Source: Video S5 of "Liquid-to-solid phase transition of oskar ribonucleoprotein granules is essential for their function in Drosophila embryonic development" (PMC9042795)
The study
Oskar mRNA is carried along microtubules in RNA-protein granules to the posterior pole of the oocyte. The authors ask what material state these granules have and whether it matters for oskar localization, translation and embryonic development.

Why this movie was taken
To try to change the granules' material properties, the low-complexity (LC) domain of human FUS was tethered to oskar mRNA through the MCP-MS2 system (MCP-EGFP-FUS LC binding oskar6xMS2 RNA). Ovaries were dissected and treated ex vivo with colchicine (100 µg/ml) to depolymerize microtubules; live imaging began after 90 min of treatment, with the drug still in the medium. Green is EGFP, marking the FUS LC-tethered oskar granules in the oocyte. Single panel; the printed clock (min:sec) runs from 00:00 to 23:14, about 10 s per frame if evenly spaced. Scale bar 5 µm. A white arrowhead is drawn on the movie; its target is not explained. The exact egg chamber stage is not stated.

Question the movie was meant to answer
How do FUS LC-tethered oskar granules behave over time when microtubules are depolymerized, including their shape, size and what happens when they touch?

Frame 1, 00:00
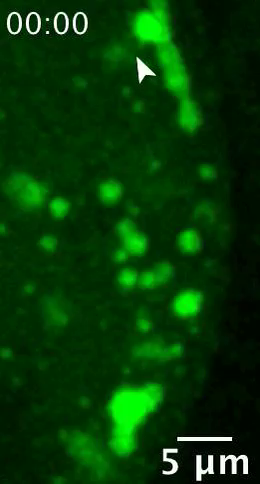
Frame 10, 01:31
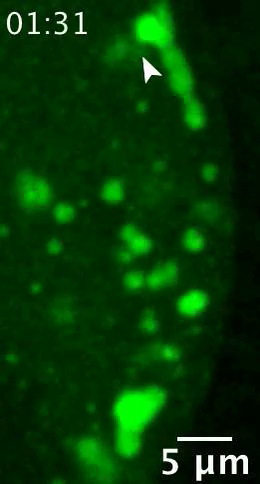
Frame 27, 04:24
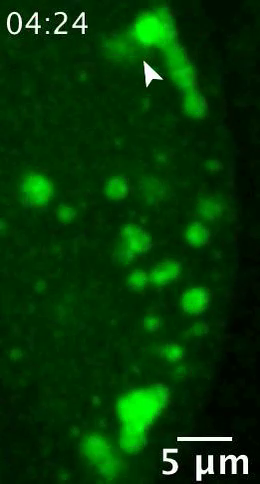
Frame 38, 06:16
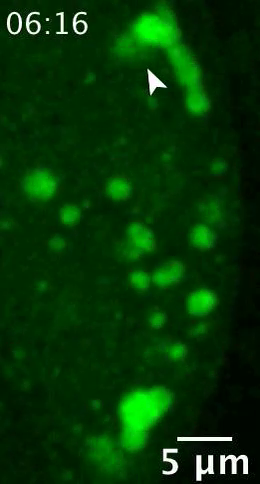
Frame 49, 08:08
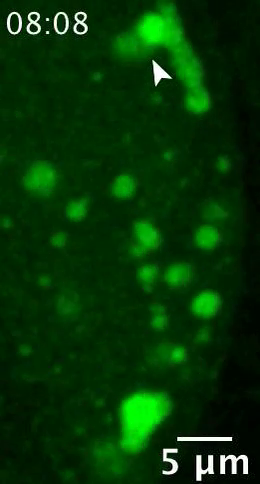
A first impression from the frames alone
Small granules relax no faster than large ones, unlike a single simple liquid. Seen: the largest bodies round most convincingly. The lobed mass loses its clefts throughout the movie (excess length decaying over roughly 15 min by my earlier measurement), and the arrowhead mass goes from a length-to-width ratio of about 1.8 to 1.25 between about 10:30 and 20:00. Bodies several times smaller are as slow or stall: the rod takes until about 19 min, the two-lobed granule keeps its waist, and the cortical pair keeps a seam for over ten minutes. Established: for a Newtonian droplet with fixed viscosity and surface tension, relaxation time grows in proportion to size, so the small bodies should finish first. Inference: viscosity or surface tension differs between granules, or small granules have a gelled or coated surface, or the material has a yield stress. The large bodies may be younger, richer in FUS LC, or poorer in solid-like native granule cores. This comparison is more informative than saying only that fusion is selective.

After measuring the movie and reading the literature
Claim that small oskar droplets stall not upheld
In one movie, the only small droplet whose rounding could be timed (1 of 6 small bodies) rounded about two to four times faster than the single large mass, and most of the other small bodies said to be stalled cannot be judged because they move in depth.

The decisive tests, contact in depth and several bodies per size class, cannot be run on this single-panel movie. What follows rests on one oocyte, with one large and one small body timed.

FUS LC-tethered oskar granules collapse into large bodies once microtubules are gone, and the paper says they fuse and relax like liquids. The first reader proposed that small bodies relax no faster than large ones, so the material cannot be one simple liquid.

The large lobed mass behaves as described: length-to-width falls from 1.86 to 1.17, with a decay time of 11.5-15.4 min at half-maximum. The interior rod, about half that diameter, was said to need 19 min. Over frames 29-124 its decay time is 3.8-6.2 min, and it is near-round by 13-15 min. Without a fit, the step from 1.75 to 1.25 takes 5.6-5.8 min in the rod and 17.5 min in the mass. That is the direction a liquid predicts, from 1 of 6 small bodies.

The rod is not perfect evidence. It dims to a third and recovers, it turns, and its apparent volume grows 34-59%. Tilt alone should not widen it, and it widens, but depth motion contributes.

The other five small cases are mixed. The cortical pair is separated by 0.5-0.8 µm beyond its half-maximum radii from 10 to 18.7 min, clearly until 14.4 min and less clearly afterwards, while one granule brightens threefold and the other halves; they close at 21-22 min. The two-lobed granule does keep a waist for about 10 min with outlines touching, which favours the first reader, although its lower lobe arrived from a dim blur. A 2.2 µm granule may be as slow as the mass or as quick as the rod, depending on the assumed floor. An early dumbbell depends on contour level, and a left interior body rounds and then elongates again. The arrowhead mass, the only body shown in Figure 6E, cannot be separated from its strand.

Video S6 holds one FUS LC body of about 2 µm relaxing in 25-28 s; it cannot test size. Native granules in Video S1 do not fuse.

I found no relaxation time or size scaling in the passages and figures examined. In vitro, fusion time proportional to radius is known, even in viscoelastic condensates, so agreement would not prove a Newtonian fluid.

Conclusion: the claimed lack of size dependence is not supported; ordinary relaxation plus depth overlap is likeliest, about 65%. Cause and mechanism are untested. A stalled minority, about 10%, needs z-stacks.

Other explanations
1. Granules differ in viscosity or surface tension. For: two-lobed waist, 2.2 µm granule. Against: rod and mass overlap per micron. About 13%.
2. Gelled or coated surface, or yield stress, in some small granules. For: the two-lobed waist; native oskar granules are solid-like and unfused (paper; Video S1); aged FUS droplets can form a shell (PMC11288893, although RNA opposes it there). Against: the rod reaches a near-round shape. About 7%.
3. The rod's rounding is mostly tilt or focus, leaving no small body timed and the size question open. For: intensity dip, rotation, 34-59% growth in apparent volume. Against: mean width increases 1.53 to 1.97 µm as length falls 2.83 to 2.28, which tilt alone of an elongated body should not give, and it stays near-round for about 8 min. About 15%.
4. Saturation or threshold distorts the large mass. Against: the 65% contour gives nearly the same time. Under 5%.

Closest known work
- PMC9042795 (opened; source): same movie, same general statement of fusion and relaxation; no size comparison found.
- PMC8514506 (opened), nearest for the size test: purified condensates of 0.8-8 µm radius fuse in a time proportional to radius, with prefactors shifted by viscoelasticity. Same test, but in vitro, many droplets and faster. It means a proportional time would not prove a Newtonian fluid.
- PMC11288893 (opened): solid surface shell on aged FUS droplets over days, favoured by surface-to-volume ratio and opposed by RNA.
- PMC11567897 (opened): solid-like oskar granules held by RNA-RNA contacts; no FUS LC relaxation in passages read.
- PMC11788481 (not opened; search result only): simulated kinetic arrest of coalescence.
Left as new: nothing established; only approximate relaxation times for two bodies in one oocyte.

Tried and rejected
- Early rod tracking merged it with its left neighbour (and again when started at frame 22 at half-maximum); final fits use frames 29-124.
- A check rod fits ran to frame 138 and included the late re-contact at half-maximum; a check replaces them.
- Mass frames 90-116 dropped from the half-maximum fit because a second granule joins its outline.
- Arrowhead mass could not be separated from ball and strand.
- Early dumbbell fit rejected as contour-dependent.
- Left interior body tried as a further test and rejected: it re-elongates.
- Positive controls: contour tracking recovers the visible rounding of the mass; the gap test reports contact for the cortical pair by about 22 min.

